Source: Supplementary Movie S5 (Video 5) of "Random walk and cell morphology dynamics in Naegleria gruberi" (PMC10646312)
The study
The authors film single Naegleria gruberi amoebae (strain NEG-M, untreated) crawling on uncoated glass in liquid growth medium at 30°C, with no directional cue, and quantify their trajectories and cell outlines.

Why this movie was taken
It is one of several single-cell examples used to describe protrusions and cell shape during movement. Phase contrast, ×40 objective, no fluorescent marker; hyaline protrusions look dark. The authors call a small bud-like bulge at the trailing end the "uroid". One image per second, 101 frames, clock printed from 0 to 100 sec; scale bar 20 µm. A motorised stage kept recentring on the cell. The grey square is the camera field, apparently placed on the black background according to stage position (stated for Movie S1), so jumps of the square would be stage moves, and the cell's position on the black canvas its true position.

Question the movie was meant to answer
How do the cell's outline and protrusions change over time, and how does this relate to its displacement and direction of movement?

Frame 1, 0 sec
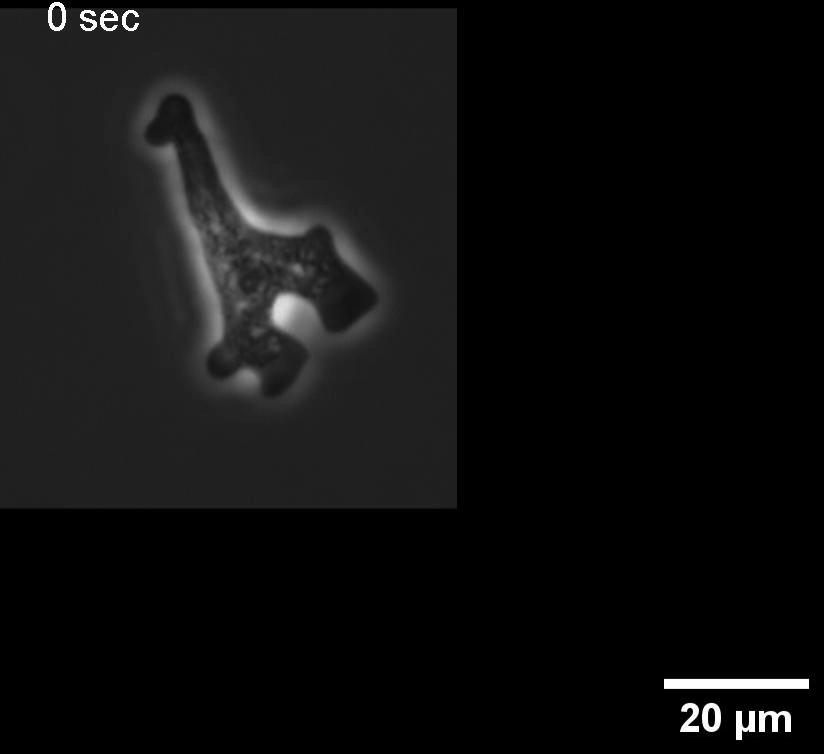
This is a single Naegleria gruberi amoeba, a fast crawler whose cytoplasm divides into a granular, organelle-filled interior and clear hyaline zones that exclude organelles. From other work, Naegleria amoebae lack cytoplasmic microtubules (PMC9036621), so shape and movement depend largely on actin. On glass they crawl with two kinds of protrusion: wrinkled, actin-filled lamellae, and rounded blebs that lack actin polymer (PMC13598255). They also build contractile actin networks with myosin 2, but its role in their migration is untested (PMC12139777), so contraction that pulls in the rear or raises internal pressure is a reasonable guess rather than a known fact here. With no directional cue, direction probably comes from competition among the cell's own protrusions; the movie lets us ask how their growth and loss relate to its path.

At the start the amoeba is strongly branched and appears to have no single front. Granular cytoplasm fills a central body and extends into three arms, spanning about 45 µm. Broad, dark hyaline lobes cap two neighbouring arms, separated by a deep concave bay, and are probably rival leading edges. The third arm, long and slender, ends in a two-lobed hyaline tip, so it could be another protrusion or a tail being drawn in. A rounded knob beside the lower lobe could be a uroid or a small pseudopod. One frame cannot separate growth from retraction; the telling signs will be which lobes advance and which arms the granules enter or leave.

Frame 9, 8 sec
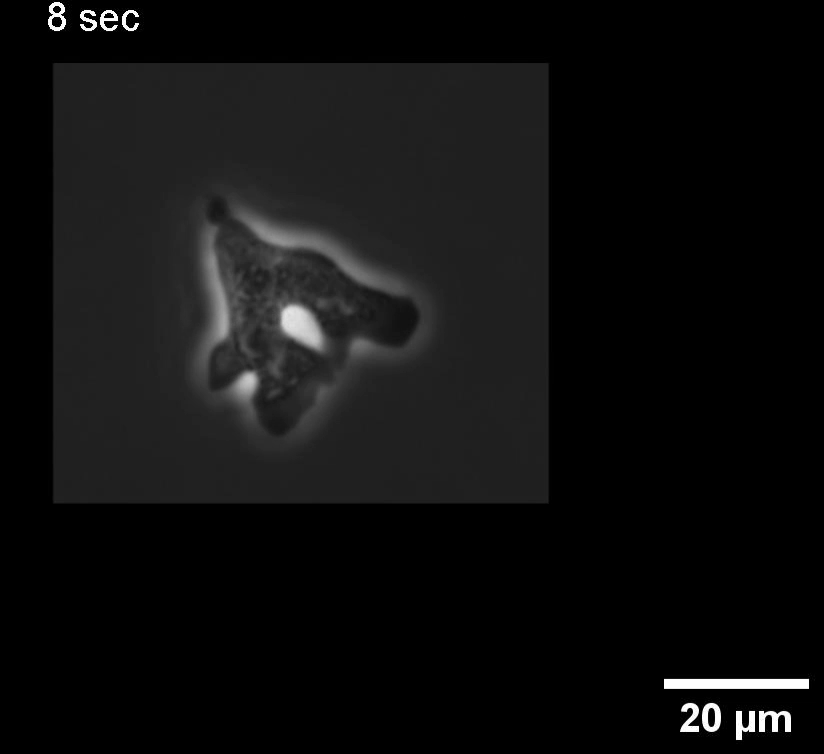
The amoeba is resolving its branched shape by hauling in the long arm, which now reads as the tail, while both rival lobes keep advancing. The arm's tip moves about 15 µm toward the body in 8 seconds, the granular cytoplasm draws back with it, and the two-lobed hyaline cap shrinks to a small bud resembling the authors' uroid. Rear actomyosin contraction is the probable driver, its pressure perhaps helping to feed the fronts.

The two fronts gain roughly 5–6 µm each in diverging directions, so neither has won. One corner of the first lobe extends as a narrower hyaline finger, which then broadens as granules follow, suggesting that protrusion has become focused there. Between the arms, their hyaline margins meet after about 5 seconds and enclose the bay as a hole. Phase contrast cannot tell membrane fusion from contact or overlap. The knob stays in place but spreads slightly, so it is more likely a small pseudopod than the uroid.

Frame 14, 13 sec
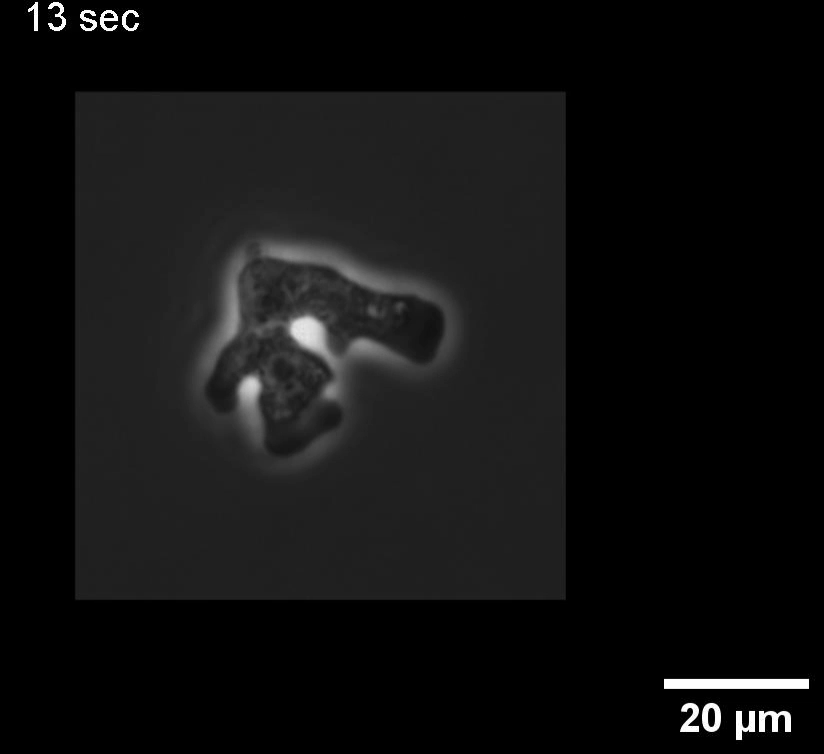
The amoeba is still pushing two rival fronts while its rear shortens, and although neither front has won, the body travels steadily between them. Its outline shifts about 4 µm in 5 seconds, near 0.9 µm per second, on almost the same heading as in the first 8 seconds. The tail tip moves in about 7–8 µm and its uroid bud shrinks and pales, probably as contraction draws cortex and cytoplasm into the body. The two fronts gain only about 2–4 µm each, and granules stream into the arm farther from the knob behind a persistent hyaline cap.

The hyaline bridge between the arms thins and parts by about 11 seconds, so the enclosed hole opens back into a bay. That argues for contact, overlap or a thin link rather than stable fusion. As it parts, the lower lobe pushes a new hyaline bulge sideways from its margin, so protrusion has regrouped there. The knob has lengthened about 2–3 µm and granules have entered its base, which strengthens its identity as a third pseudopod.

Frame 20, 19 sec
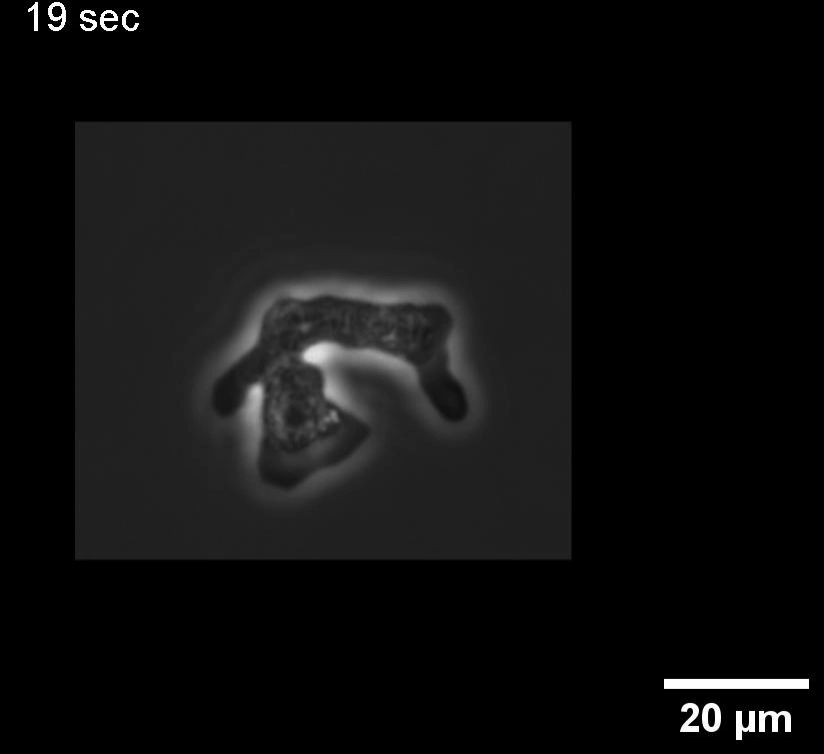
The amoeba is turning one of its rival fronts without dismantling the arm behind it, so its two main protrusions now point in less divergent directions. At the end of the arm farther from the knob, the broad hyaline cap almost stops advancing. One corner sharpens by about 15 seconds, then extends as a narrow hyaline pseudopod, reaching about 8 µm by 19 seconds. Granules fill much of the old cap, suggesting that actin-driven protrusion has refocused at that corner, with pressure probably helping to extend it.

The other front gains about 4 µm, and its sideways bulge joins the main lobe in a wide lamella. A round body with a dark centre, probably the nucleus with its nucleolus, moves about 6 µm with the cytoplasm into this arm. The rear draws in about 6 µm and its uroid bud disappears, consistent with continued contraction. The knob's tip barely moves as the body shifts past it, so this third pseudopod has probably stalled.

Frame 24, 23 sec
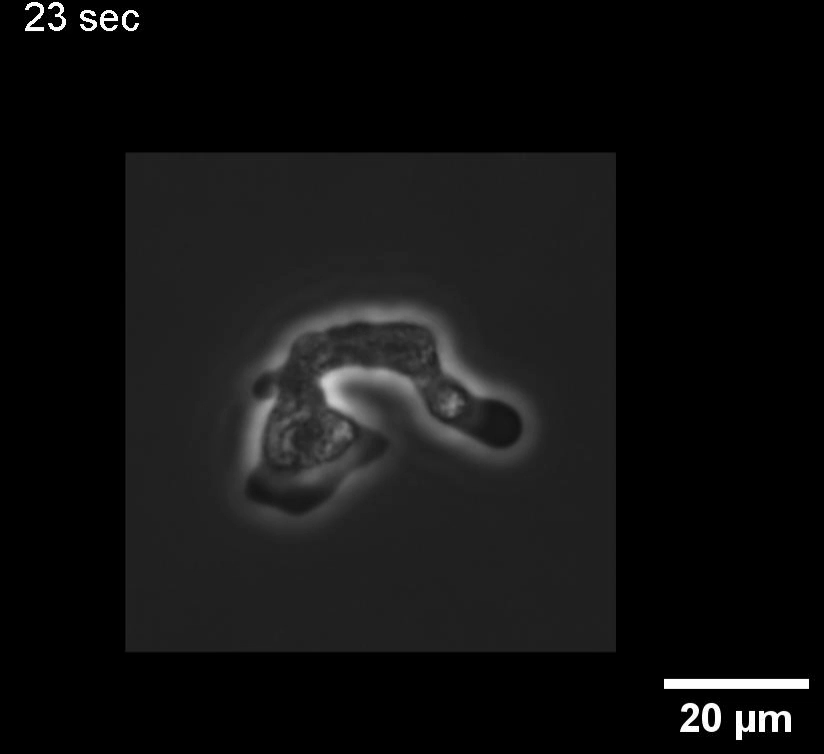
The amoeba is now giving up its third pseudopod while feeding cytoplasm into the newest one, so the contest narrows to two fronts. The stalled knob draws in about 6 µm over 4 seconds and ends as a small hyaline bud on the trailing flank. Local cortical contraction after protrusion fails is the probable cause. The bud now resembles the authors' uroid, although it began as a pseudopod.

The narrow pseudopod extends about 9 µm, near 2 µm per second, but veers outward from the start of the interval, partly undoing the earlier convergence. Granules reach its base only around 22 seconds, then a compact granular mass pushes several micrometres in behind a persistent hyaline cap. The clear zone therefore leads and bulk flow follows. Its smooth, rounded tip resembles the actin-free blebs described on glass (PMC13598255), though an actin-driven pseudopod would also lead with clear cytoplasm, and nothing here reports actin. The corner behind it withdraws about 3–4 µm.

The broader front advances about 4 µm, carrying the probable nucleus with it, while the trailing edge of the connecting cytoplasm moves forward similarly: the whole cell is displaced despite having two leaders.

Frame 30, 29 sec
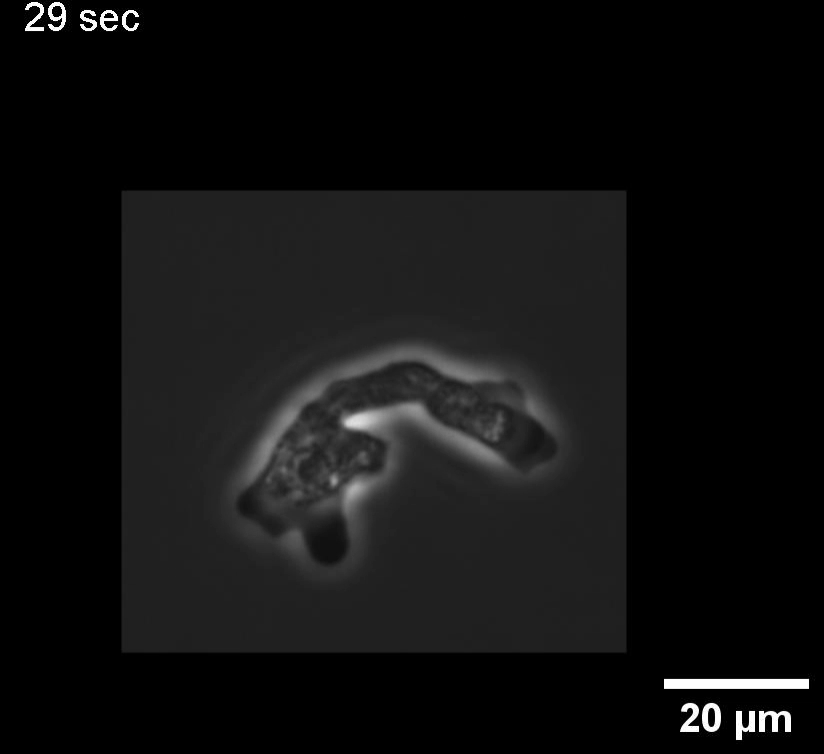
The amoeba is repeating at its broader front what it did earlier at the other: a wide lamella gives way to one narrow pseudopod. From about 26 seconds the hyaline zone concentrates in the middle of the leading margin, then a blunt lobe pushes out, 7–8 µm beyond the old edge by 29 seconds and still free of granules. The outer corner barely advances, and granules fill the bay-side fringe. The lobe's smooth, round outline resembles a bleb, in which pressure lifts membrane off the cortex; locally refocused actin assembly is the alternative.

The rival pseudopod slows to about 1 µm per second. Granules move up some 7 µm behind its cap, and a pale, probably thin lamella spreads from its outer flank after about 26 seconds, so protrusion there is becoming less focused.

The trailing bud is absorbed by about 28 seconds. The connecting cytoplasm narrows and shifts forward about 6 µm, and the probable nucleus about 5 µm, consistent with rear contraction. Both leaders persist, stretching the cell between them.

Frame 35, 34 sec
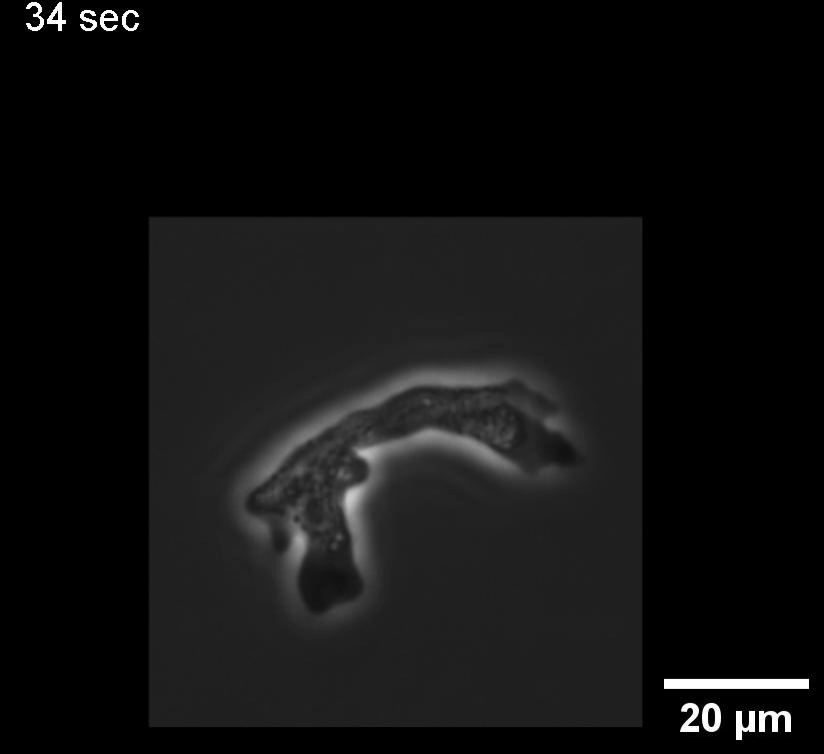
The amoeba is turning its newest pseudopod into an established front by sending the cell interior after it. The lobe lengthens about 6–7 µm, at nearly 2 µm per second until 31 seconds, then at about half that rate as its cap widens from roughly 6 to 9 µm and becomes angular. Granules begin filling its neck as growth slows, and the probable nucleus moves some 6 µm toward it. The continued clear cap and its broadening suggest that actin assembly is spreading along the margin, although pressure may have helped launch the lobe.

Competing parts of the old lamella lose ground. The bay-side fringe draws back about 3 µm into a knob, while the outer corner recedes slightly and leaves a small hyaline remnant, probably because protrusive activity has shifted to the new lobe.

The rival front still gains about 4 µm, but its pale flank extends into a separate thin prong, leaving that end forked. The connecting cytoplasm follows by about 4 µm, so neither leader has yielded.

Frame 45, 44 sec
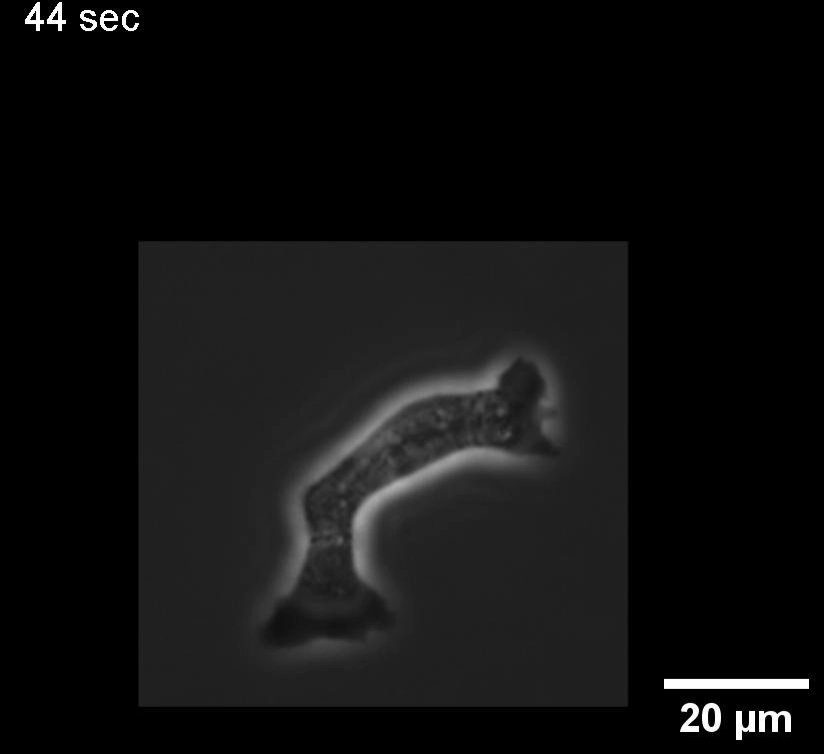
The amoeba sends its probable nucleus into the newer front and draws in the competing margins around it, but much of the granular interior stays in the connecting tube and the rival end has redirected rather than collapsed. The bay-side knob is absorbed by about 39 seconds, and the old outer corner and its hyaline remnant retract about 8 µm, probably through local cortical contraction, which leaves a simple bent tube. The probable nucleus moves about 7 µm into the arm, with granules behind its cap. This front gains only about 4–5 µm, more slowly after 37 seconds, while its cap doubles to about 18 µm wide and its margin becomes scalloped, as in the actin-filled lamellae described for this species (PMC13598255).

At the other end, the narrow pseudopod stops and withdraws about 3 µm, and the pale prong shrinks. From around 41 seconds a dark, granule-free lobe grows from the outer flank near the prong's base, reaching 4–5 µm. It points almost opposite to the newer front, so the ends again diverge. With the cell stretched to its longest so far, the body slows from about 0.9 to 0.3 µm per second.

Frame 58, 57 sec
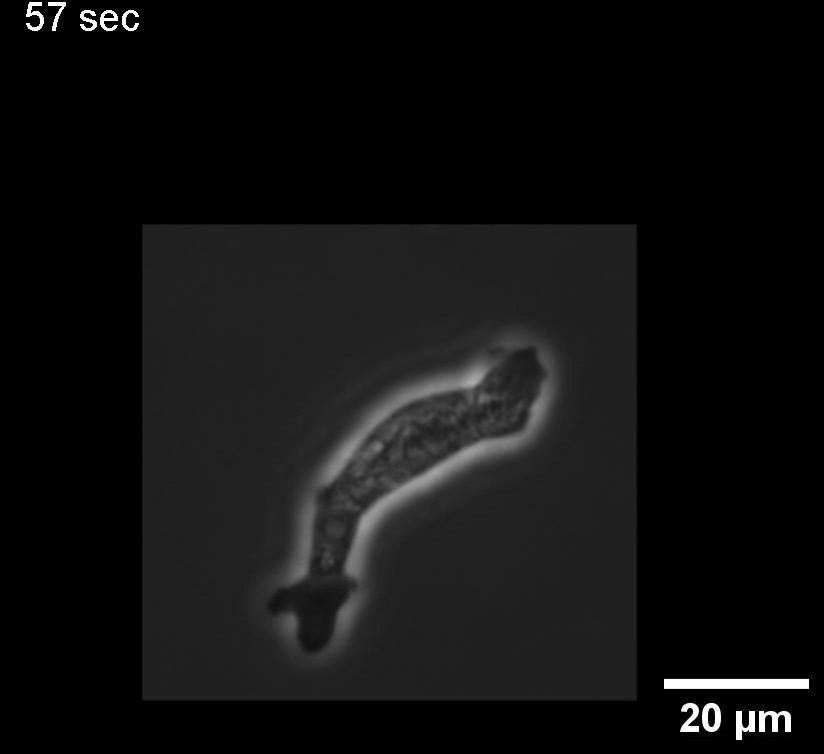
The amoeba's newer front falters: its lamella collapses while cytoplasm gathers in the body and the rival end, so the cell barely travels, at about 0.2 µm per second. The 18 µm crescent holds until about 48 seconds, then its bay-side corner withdraws roughly 6–7 µm by 57 seconds, and its outer corner follows after 54 seconds. From about 54 seconds a blunt hyaline lobe emerges between the shrinking shoulders and stands out about 5 µm by 57 seconds, yet its tip reaches only about 1 µm beyond the old margin. A last local protrusion, driven by actin or pressure, is therefore made conspicuous mainly by retraction on either side.

Granules retreat 2–3 µm from the cap's base, the neck narrows and the mid-body thickens. The round body in the neck drifts about 3 µm backward. Its path continues that of the probable nucleus, although its centre looks bright here, so a vacuole is not excluded.

At the rival end, the prong retracts by about 50 seconds, while granules fill the outward lobe, which gains only about 2 µm. A faint, probably thin protrusion appears beside its tip from about 55 seconds.

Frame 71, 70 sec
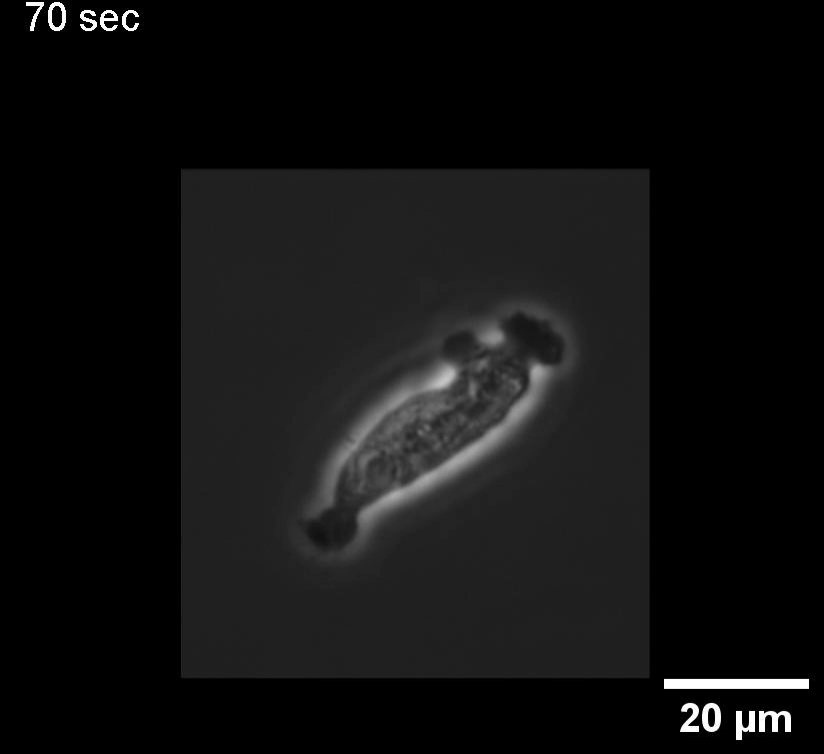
The amoeba reverses polarity: the former front becomes its tail, and the rival end takes the lead. The old front's shoulders are absorbed by about 64 seconds, leaving a rounded hyaline knob that now resembles the uroid. Its tip retracts about 14 µm overall: slowly from about 59 seconds, before any new front has formed, then near 2 µm per second after 66 seconds.

At the rival end, a small hyaline bud appears at one corner by 63–64 seconds and gains about 4 µm by 66 seconds, then stops extending but broadens into a cap about 9 µm wide, while granules fill the cytoplasm behind it. Failure of the old front thus comes first and the new front second, with fast retraction last. Protrusion at one end and probable actomyosin contraction at the other may reinforce each other, perhaps through pressure or membrane tension. The round body, probably the nucleus, moves roughly 10 µm toward the new front.

The cell straightens and shortens from about 52 to 44 µm because its rear outpaces its front. A second hyaline lobe, pale at 68 seconds and dark by 70, reopens competition at the leading end.

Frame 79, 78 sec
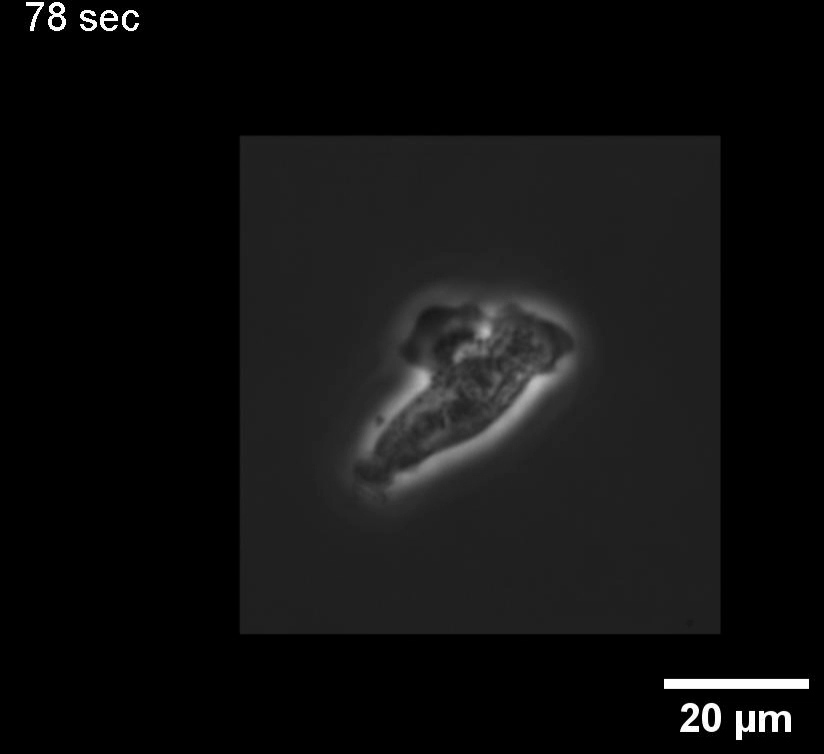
The amoeba consolidates its reversed polarity by pulling in the new tail, while protrusion at the leading end shifts to the second lobe. The rear knob keeps advancing through the interval, about 10 µm in all and fastest before 73 seconds, then shrinks and pales after 75 seconds, which supports its reading as a uroid. Fine strands trail from it from the early seconds of the interval and may be membrane still stuck to the glass. The round body moves forward about 7 µm, consistent with rear contraction carrying the cytoplasm along.

The established front gains only 1–2 µm. Granules fill most of its cap, leaving a thin hyaline rim, so protrusion there has probably slowed while flow from the rear continues. The cell therefore shortens from about 45 to 35 µm. The second lobe spreads from about 5 to 11 µm wide, reaching some 6 µm outward from the flank, with few granules beyond its base. Protrusive activity has strengthened there, and this could turn the cell if the interior follows.

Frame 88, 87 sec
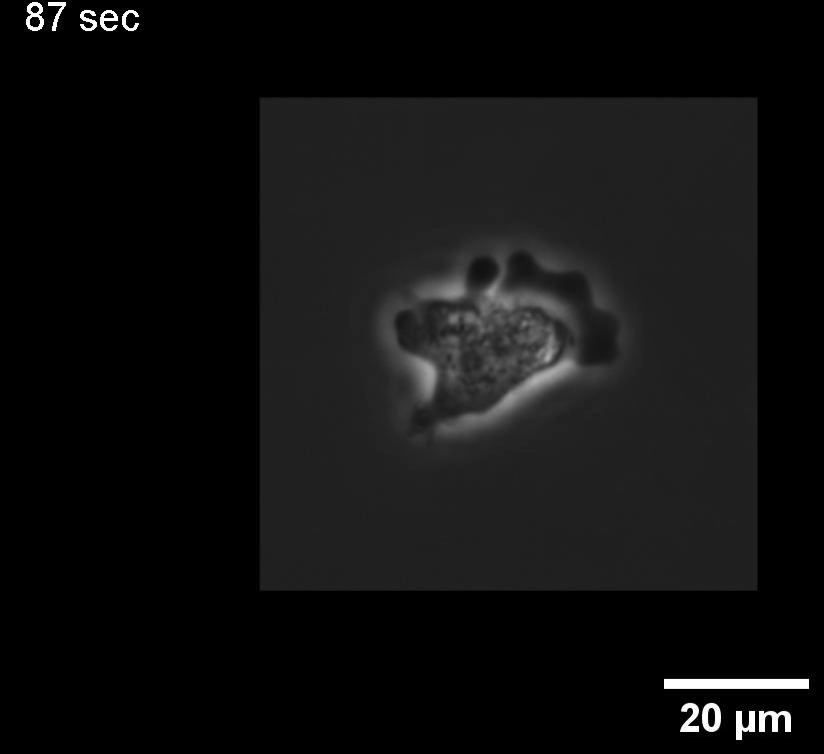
The amoeba returns protrusion to the established front, so the second lobe does not take over the lead. By 80 seconds the thin rim there thickens into a hyaline cap, while a pale protrusion rises on the neighbouring flank. The two join by 84 seconds into a dark crescent that reaches about 20 µm along the margin and 6–7 µm beyond the old edge. Granules advance only 1–2 µm and end at a sharp, curved dark line close to the former edge. The crescent's scalloped margin fits an actin-filled lamella, but a line left at the old edge also resembles the actin arcs, remnants of the old cortex, seen behind blebs in this species (PMC13598255). It may combine both modes.

A round hyaline bud appears in the gap between the fronts by 84 seconds and swells to about 4 µm. Its shape fits a pressure-driven bleb, but a small actin-driven pseudopod is possible. The second lobe fills with granules and stalls, its hyaline zone shrinking to a small outer knob.

The tail draws in about 10 µm, and the probable nucleus, its dark centre visible again, moves forward a similar distance or slightly more. Contraction is therefore probably gathering the interior into a compact body behind the new front.

